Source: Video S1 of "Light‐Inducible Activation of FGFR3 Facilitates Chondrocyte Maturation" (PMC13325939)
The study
The authors build a blue-light-responsive version of the growth factor receptor FGFR3 (OptoFGFR3) and test what switching it on does to signalling in HEK293T cells, and to chondrocytes made from human pluripotent stem cells or taken from osteoarthritic cartilage.

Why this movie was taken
It is part of the first characterisation of the construct, in live HEK293T cells expressing OptoFGFR3. The protein joins the cytoplasmic domain of FGFR3 to the CRY2PHR photoreceptor domain, intended to self-associate in blue light, and to mCherry; an N-terminal myristoylation signal was added to favour membrane localisation. Red is mCherry, so it shows where OptoFGFR3 is; there is no separate marker for any compartment. Blue light is 488 nm. Single view, one colour, 31 frames. The frames shown carry no clock, scale bar or label; frame interval, scale and the exact moment illumination starts are not given. The file's caption is only a file name, so the content is inferred from the text.

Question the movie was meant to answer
Does the distribution of OptoFGFR3 within cells change under blue light, and if so, where and how fast?

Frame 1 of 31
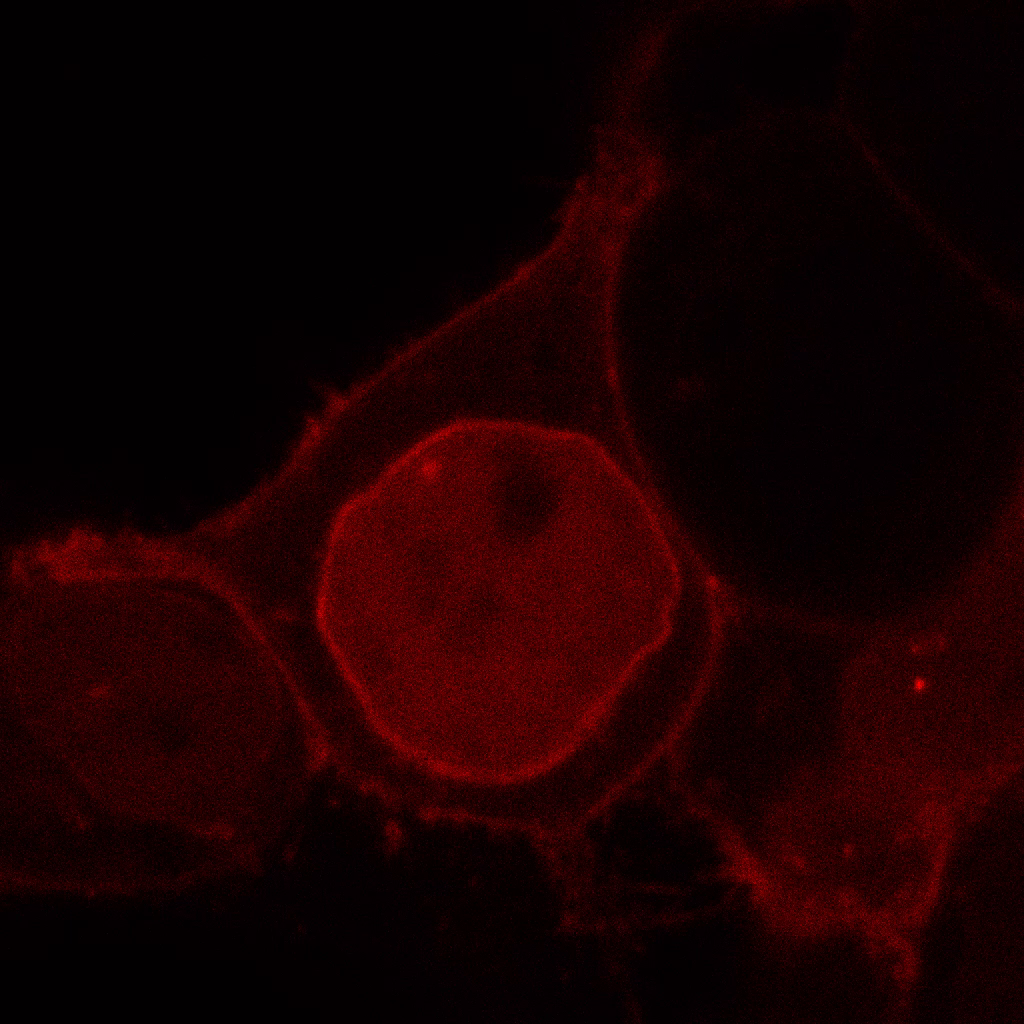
OptoFGFR3 is a receptor reduced to its signalling half. Normally, FGF ligand outside the cell brings FGFR3 molecules together so that their kinase domains phosphorylate one another and start pathways such as ERK. Here the ligand-binding and transmembrane parts are gone: a myristoyl lipid is meant to hold the kinase at the membrane, and CRY2PHR should cluster it in blue light. The movie asks whether the protein redistributes; mCherry reports its location, not kinase activity.

At the start, OptoFGFR3 is spread mostly smoothly over several pools. It lines the plasma membrane of the central HEK293T cell, including its ruffled, spiky edges, as expected if the lipid anchor works. The cytoplasm holds little, yet a large round compartment is filled with protein and bounded by a brighter rim. This is almost certainly the nucleus, with nucleoli probably making the darker patches and protein at the nuclear envelope the rim, although no marker confirms it. Membrane targeting is therefore incomplete. Neighbouring cells carry less protein, suggesting uneven expression.

A few spots already exist, including one inside the central nucleus near its rim and a sharper one in a neighbour. They could be pre-existing aggregates or early clusters; without the illumination time, this frame cannot be called a strict dark state.

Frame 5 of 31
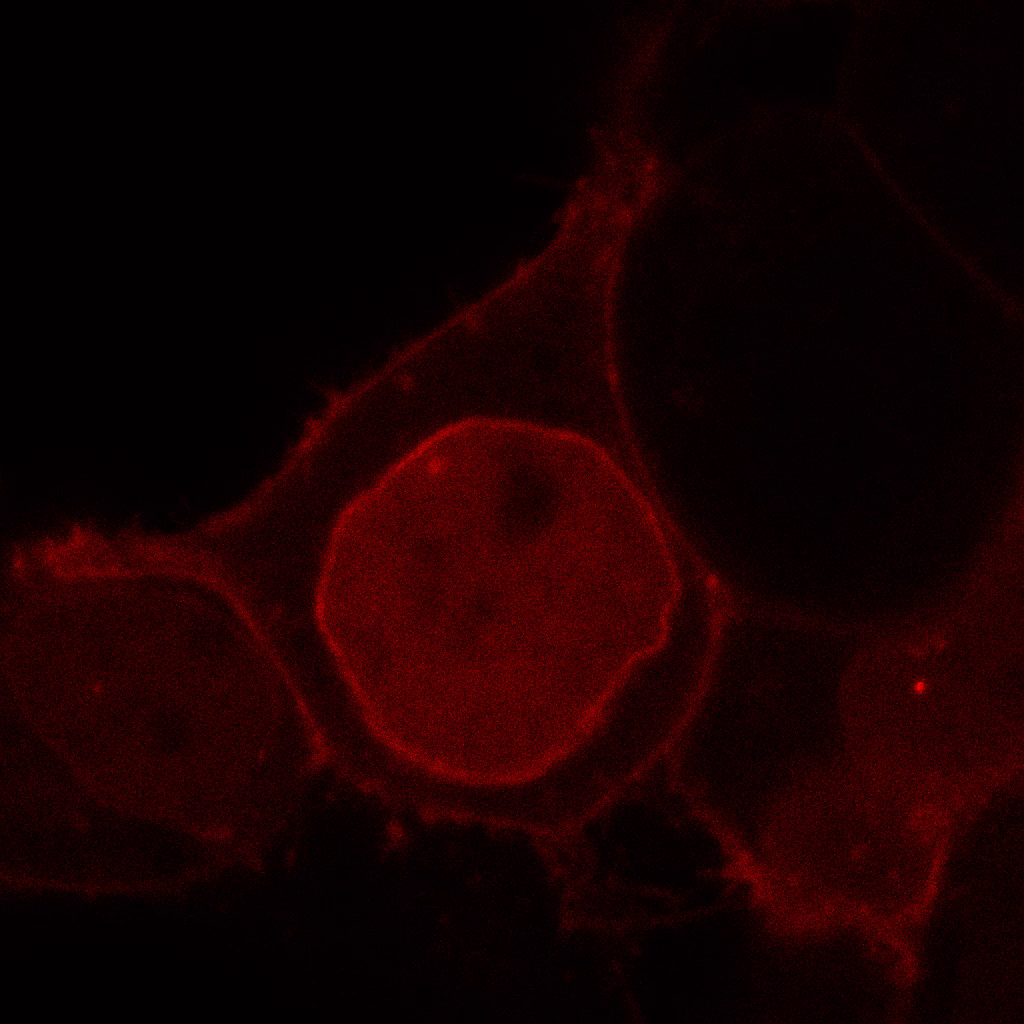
OptoFGFR3 has not redistributed. The nuclear pool of the central cell dims by only about 2% over the first five frames, a rate bleaching can explain, and the contrast between nuclear envelope and nucleoplasm stays constant. The plasma membrane and envelope are lined almost continuously, and the same single spot sits near the nuclear rim. Either blue light has not yet started or acted long enough, or any assemblies are too small to resolve. Absence of foci alone would not decide this, because in other cells mCherry-CRY2PHR forms few visible clusters even in blue light [PMC5482817], and receptor dimers could signal without forming spots. These frames therefore serve best as a steady baseline.

One small change is that the central cell now has a faint spot or two in or just under its free plasma membrane, one of which persists over several frames. These could be first membrane clusters or endocytic vesicles carrying lipid-anchored protein. Small spots in the lower neighbour's cytoplasm come and go, which fits vesicles moving through the focal plane, so a few new spots are not yet evidence of a light response.

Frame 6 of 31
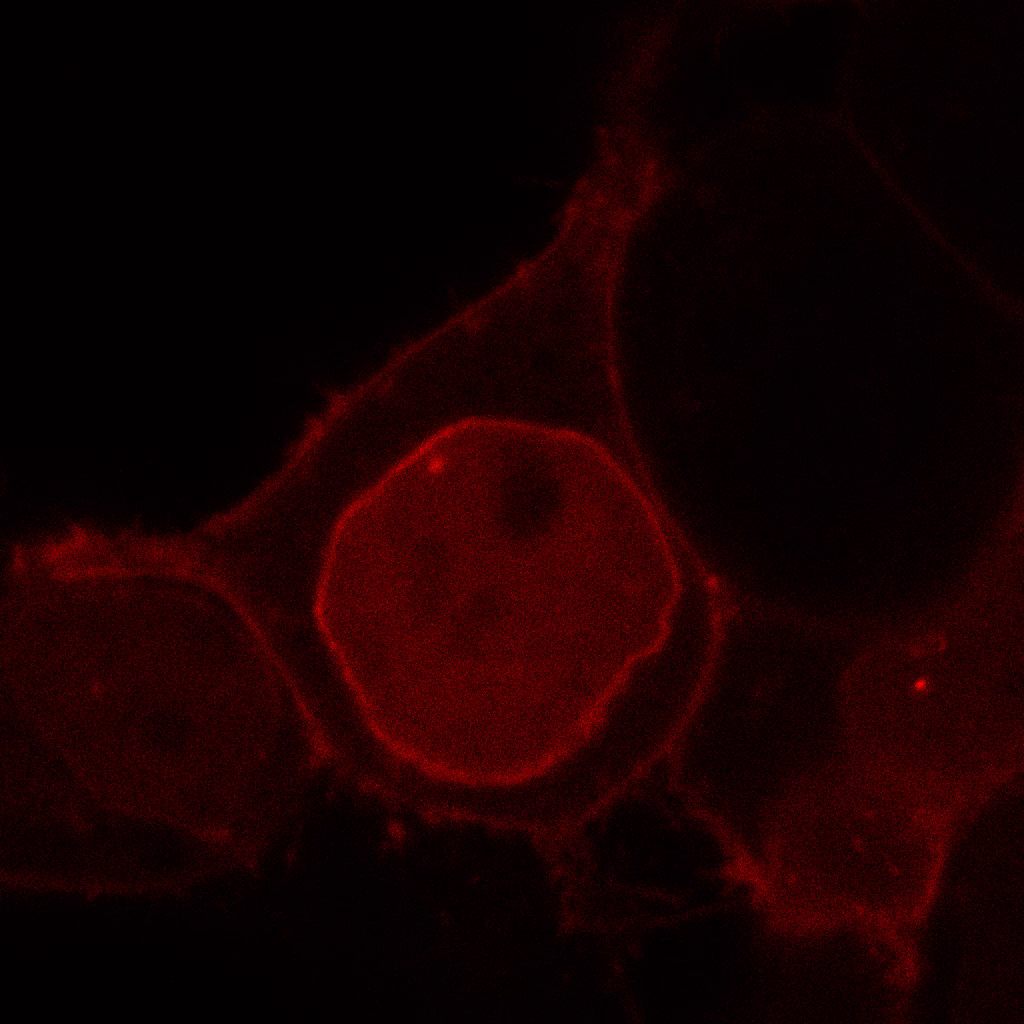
OptoFGFR3 gives its first slight sign of leaving the nucleoplasm. The central nuclear pool loses about 5% within a single frame, several times more than in any frame before, while the nuclear envelope holds or slightly gains, so the envelope now stands out a little more against the interior. The loss is even across the whole nucleus and is barely visible by eye. Bleaching could contribute, since the cytoplasm and plasma membrane also dim by a few percent, but uniform bleaching would lower the envelope too. Blue light may therefore have begun around now, although a single small step is weak evidence. Diffuse protein still fills the nucleus around its probable nucleoli, and no broad set of foci has formed.

The spots behave differently by compartment. The one lying in the cytoplasm just beneath the central cell's free membrane is no longer visible there, while the faint one at the membrane itself remains. Loss within a single frame fits a mobile vesicle leaving the focal plane or reaching the membrane better than a growing CRY2 cluster, although dispersal is possible. The nuclear spot holds its position near the envelope and looks slightly crisper, but it had already fluctuated this much, so recruitment cannot be claimed.

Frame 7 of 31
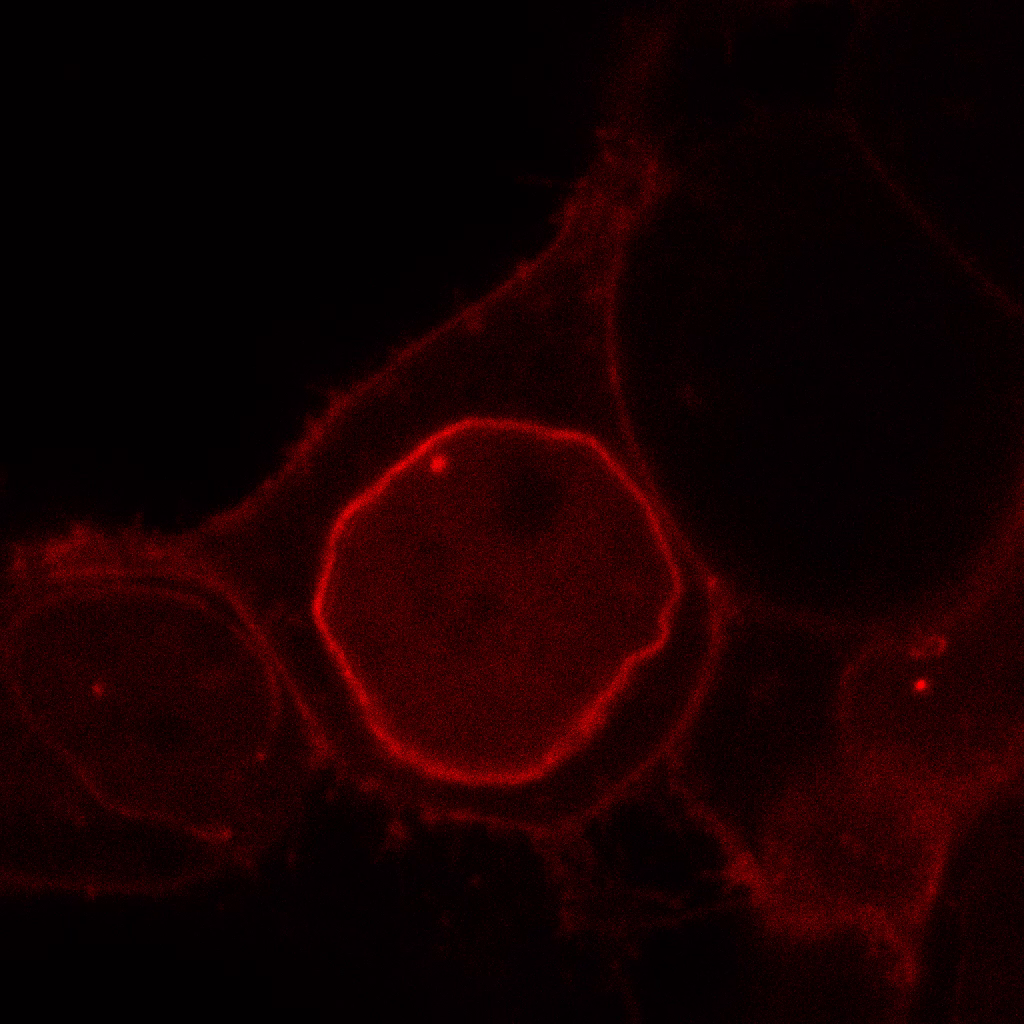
OptoFGFR3 abruptly redistributes from the soluble pool to membranes. In the central cell the nucleoplasm loses about a quarter of its signal in one frame while the nuclear envelope brightens by about 30% all the way round. Bleaching alone cannot explain a gain at the rim, and the unchanged nuclear outline argues against a focus shift. Protein has probably moved from the nucleoplasm to the inner nuclear membrane, though the envelope's two membranes are not resolved. Other nuclei respond in the same frame: the left neighbour's envelope stands out as its interior dims, and an arc of envelope appears around the right neighbour's darkening nucleus.

The plasma membrane gains too, but only by about 7–10% along both free edges and cell contacts, as the central cytoplasm dims. A likely mechanism is avidity: a single myristoyl group holds membrane weakly, but CRY2PHR oligomers would carry several and bind more firmly to whichever membrane they meet. The envelope would then gain more because the nucleus held the larger soluble pool.

Existing spots in all three nuclei, and a small ring on the inner side of the right neighbour's envelope, brighten together, which fits recruitment to existing assemblies or membrane folds. Illumination has probably begun by now, but its timing and any kinase activation remain unshown.

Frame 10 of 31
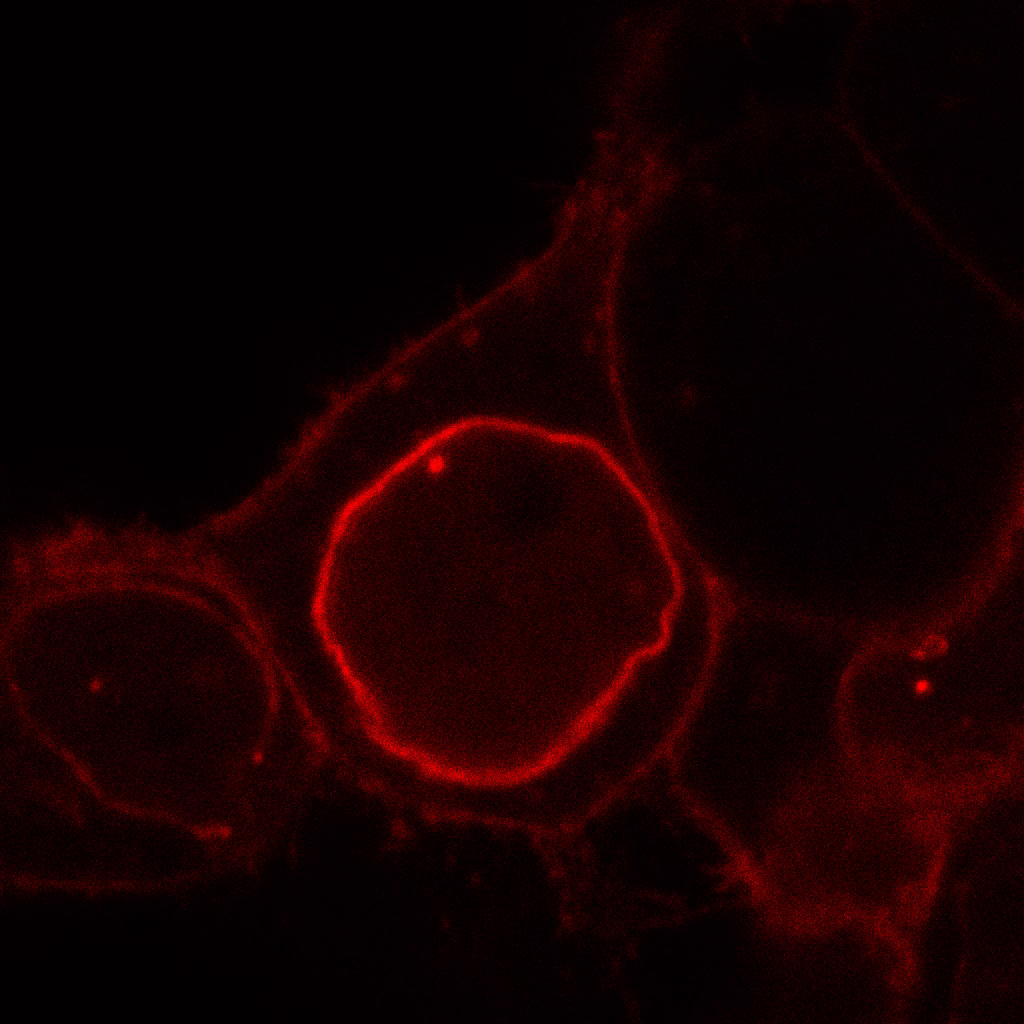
OptoFGFR3 keeps leaving the nucleoplasm for the nuclear envelope, and the central nucleoplasm is down to about half its starting signal. The nucleus darkens in steps that get smaller, as expected when a finite free pool runs down, and its nucleoli lose contrast because less protein remains around them. The envelope stays bright and continuous, and the nuclear spot persists without many new foci forming. The cytoplasm dims rather than fills as the nucleus empties, so bulk export is unlikely, and the retained envelope signal argues against bleaching as the main cause.

The neighbours follow the same course. The left neighbour's nucleoplasm dims as its envelope sharpens, somewhat more slowly than in the brighter central cell, and the right neighbour's curved envelope strengthens. Even a very dim cell beyond it now shows a thin line resembling a nuclear envelope, so the response is shared across expression levels. This strengthens the avidity idea, although binding to an envelope protein could look the same.

The plasma membrane holds a smaller gain, roughly 7–19% above its starting level, while the cytoplasm inside it has lost about a fifth. Faint spots just beneath the central cell's free edge are now clearer, possibly endocytic vesicles or small membrane-bound clusters.

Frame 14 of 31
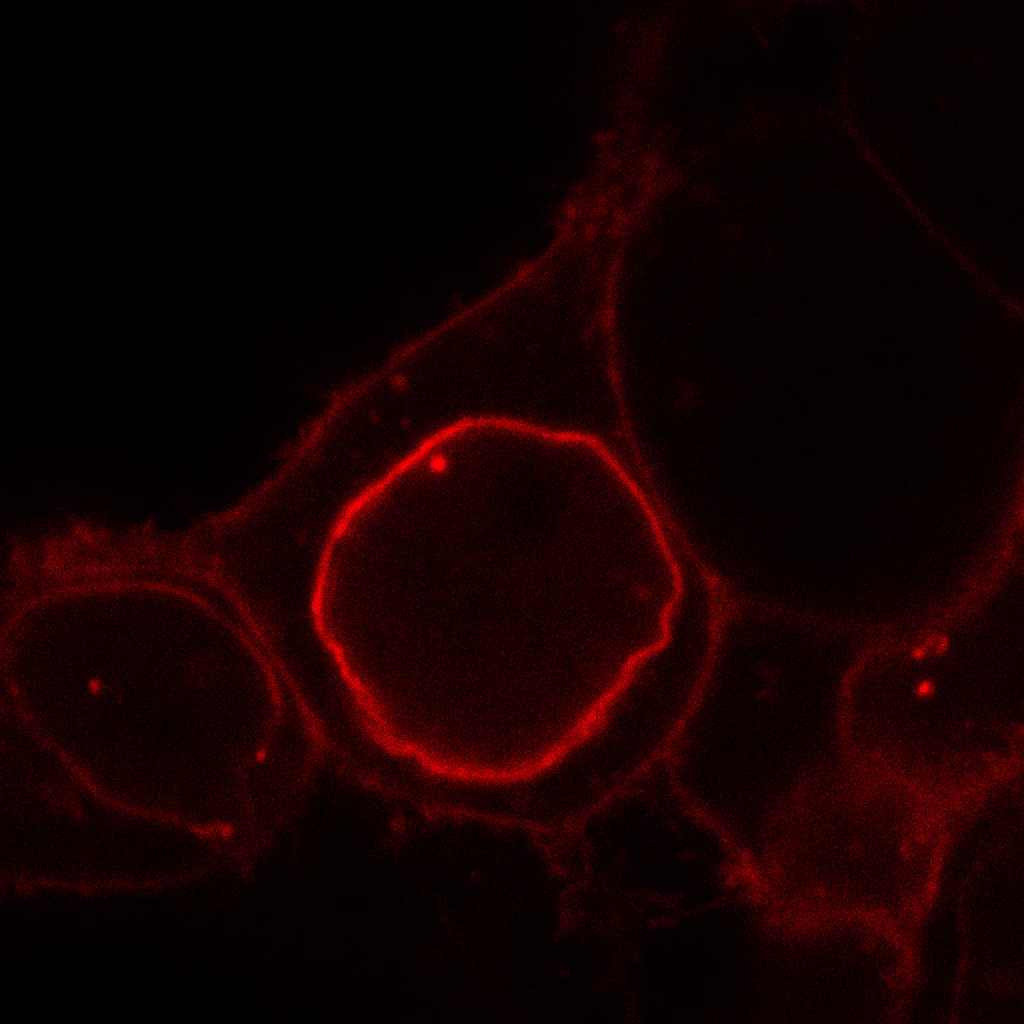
OptoFGFR3's relocation is approaching completion. The central nucleoplasm dims only slightly further, while the envelope stays bright and continuous without an additional gain. This fits a nearly exhausted free pool, although some of the late dimming could now be bleaching. The retained rim shows that the bound protein is not rapidly returning to the nucleoplasm. It also does not gather into large patches, so any oligomers are probably small and spread along the membrane. The nuclear spot looks slightly fuller but stays close to the envelope, consistent with modest recruitment to an existing assembly.

Outside the nucleus, the plasma membrane keeps its small gain while the cytoplasm has lost more than a quarter of its starting signal, so soluble protein is being depleted on both sides of the envelope. The spots remain dynamic. One beneath the central cell's free edge persists while another fades, and a couple of small ones appear deeper in the cytoplasm, as expected for vesicles crossing the focal plane. On the inner side of the right neighbour's curved envelope, the small ring has brightened along with the envelope and becomes more punctate. An envelope fold or another membrane-bound body changing tilt would fit, although protein clustering on it is possible.

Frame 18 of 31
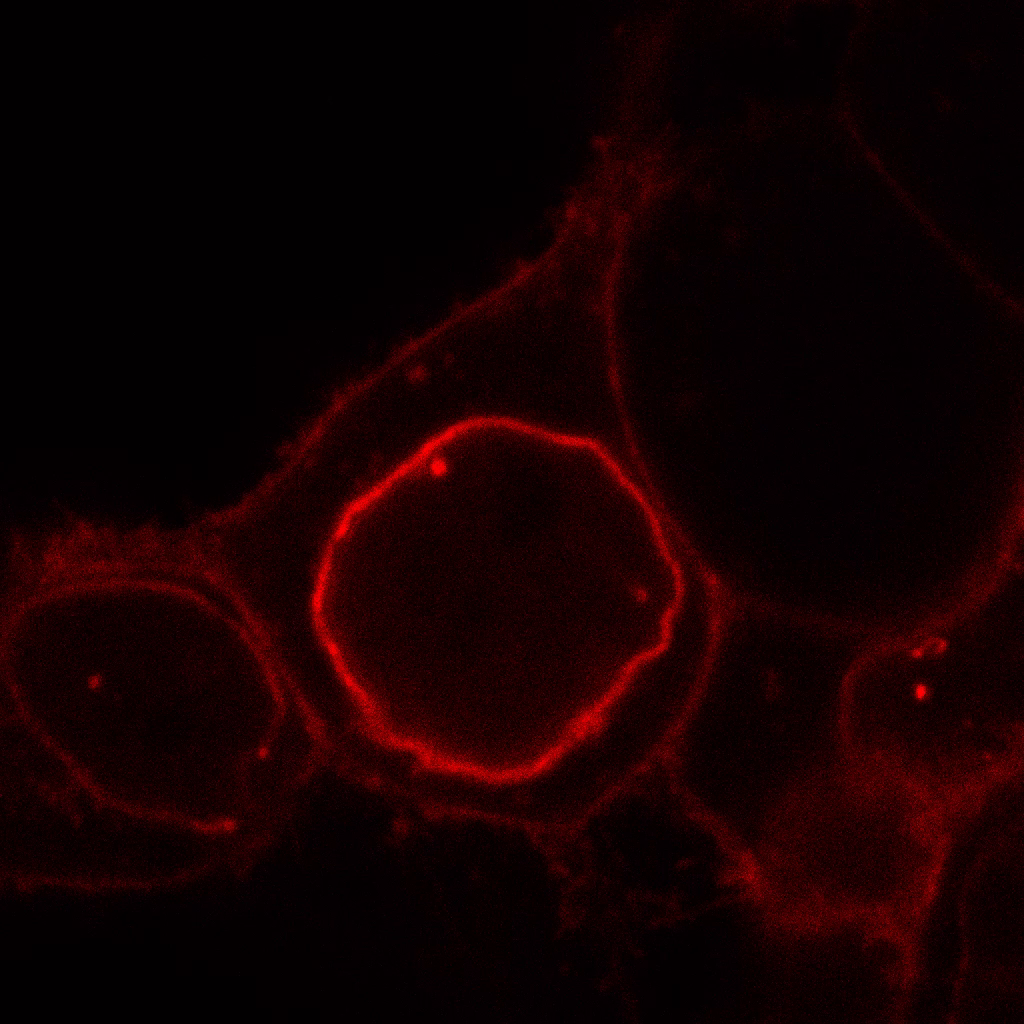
OptoFGFR3 has reached a near-plateau in its new distribution. The nuclear envelopes of the central cell and left neighbour keep most of their protein, while the little left in the nucleoplasm falls only marginally, an amount bleaching could also explain. The bound state is therefore being maintained, as expected if continuing blue light sustains CRY2PHR association, though the light schedule is unknown. The plasma membrane gains no more but remains slightly above its starting level.

A second spot inside the central nucleus, close to the envelope on the side facing the right-hand cells, was barely visible before and becomes distinct, then weakens by about a quarter. It could be a small assembly gaining protein, but a particle or envelope fold drifting through focus fits the rise and partial fall equally well. The original nuclear spot stays close to the envelope without clear growth.

In the right neighbour, the punctate structure just inside the envelope looks more like a ring again, so its earlier change was more likely a shift in shape or tilt than lasting clustering. Cytoplasmic spots beneath the central cell's free edge keep shifting.

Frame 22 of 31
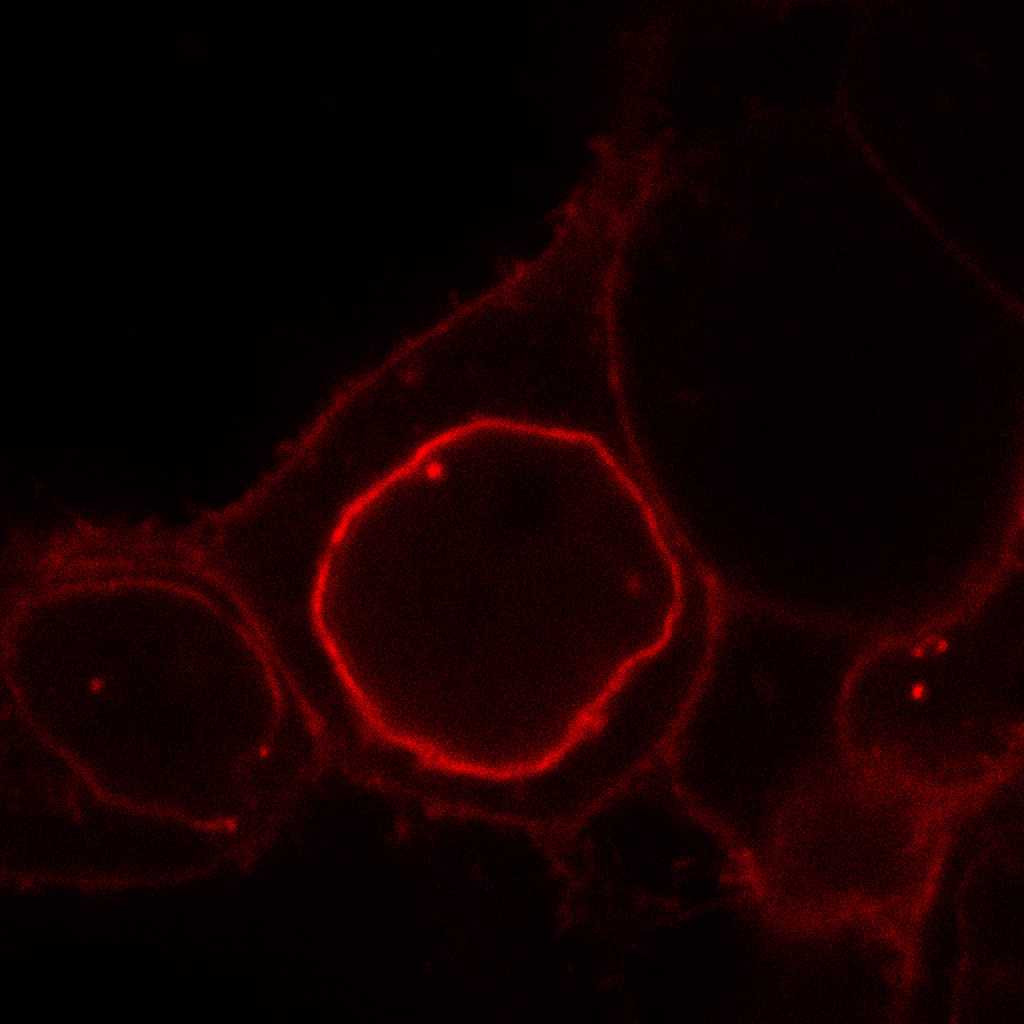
OptoFGFR3 holds its new distribution: the nuclear envelopes of the central cell and left neighbour remain continuously lined, and protein does not visibly return to the nucleoplasm. Binding and release at the membrane are therefore probably near balance, although this frame cannot separate continued exchange from a static, tightly bound pool. Slight dimming of the central envelope, without any compartment filling in return, is more likely bleaching or a small focus change than release.

The second spot in the central nucleus loses almost half of its contrast by the next frame, fades further, and is only slightly clearer at the end. This argues against an assembly steadily gaining protein and favours a particle or envelope fold moving through focus. The original spot persists beside the envelope with little displacement, as expected for a confined assembly.

In the right neighbour, the ring just inside the envelope opens into an arc with a dot at each end, supporting a reversible change in the shape or tilt of a membrane-bound body. The plasma membrane's small gain is now fading slowly, in step with the envelope, so both membranes are probably bleaching rather than releasing protein.

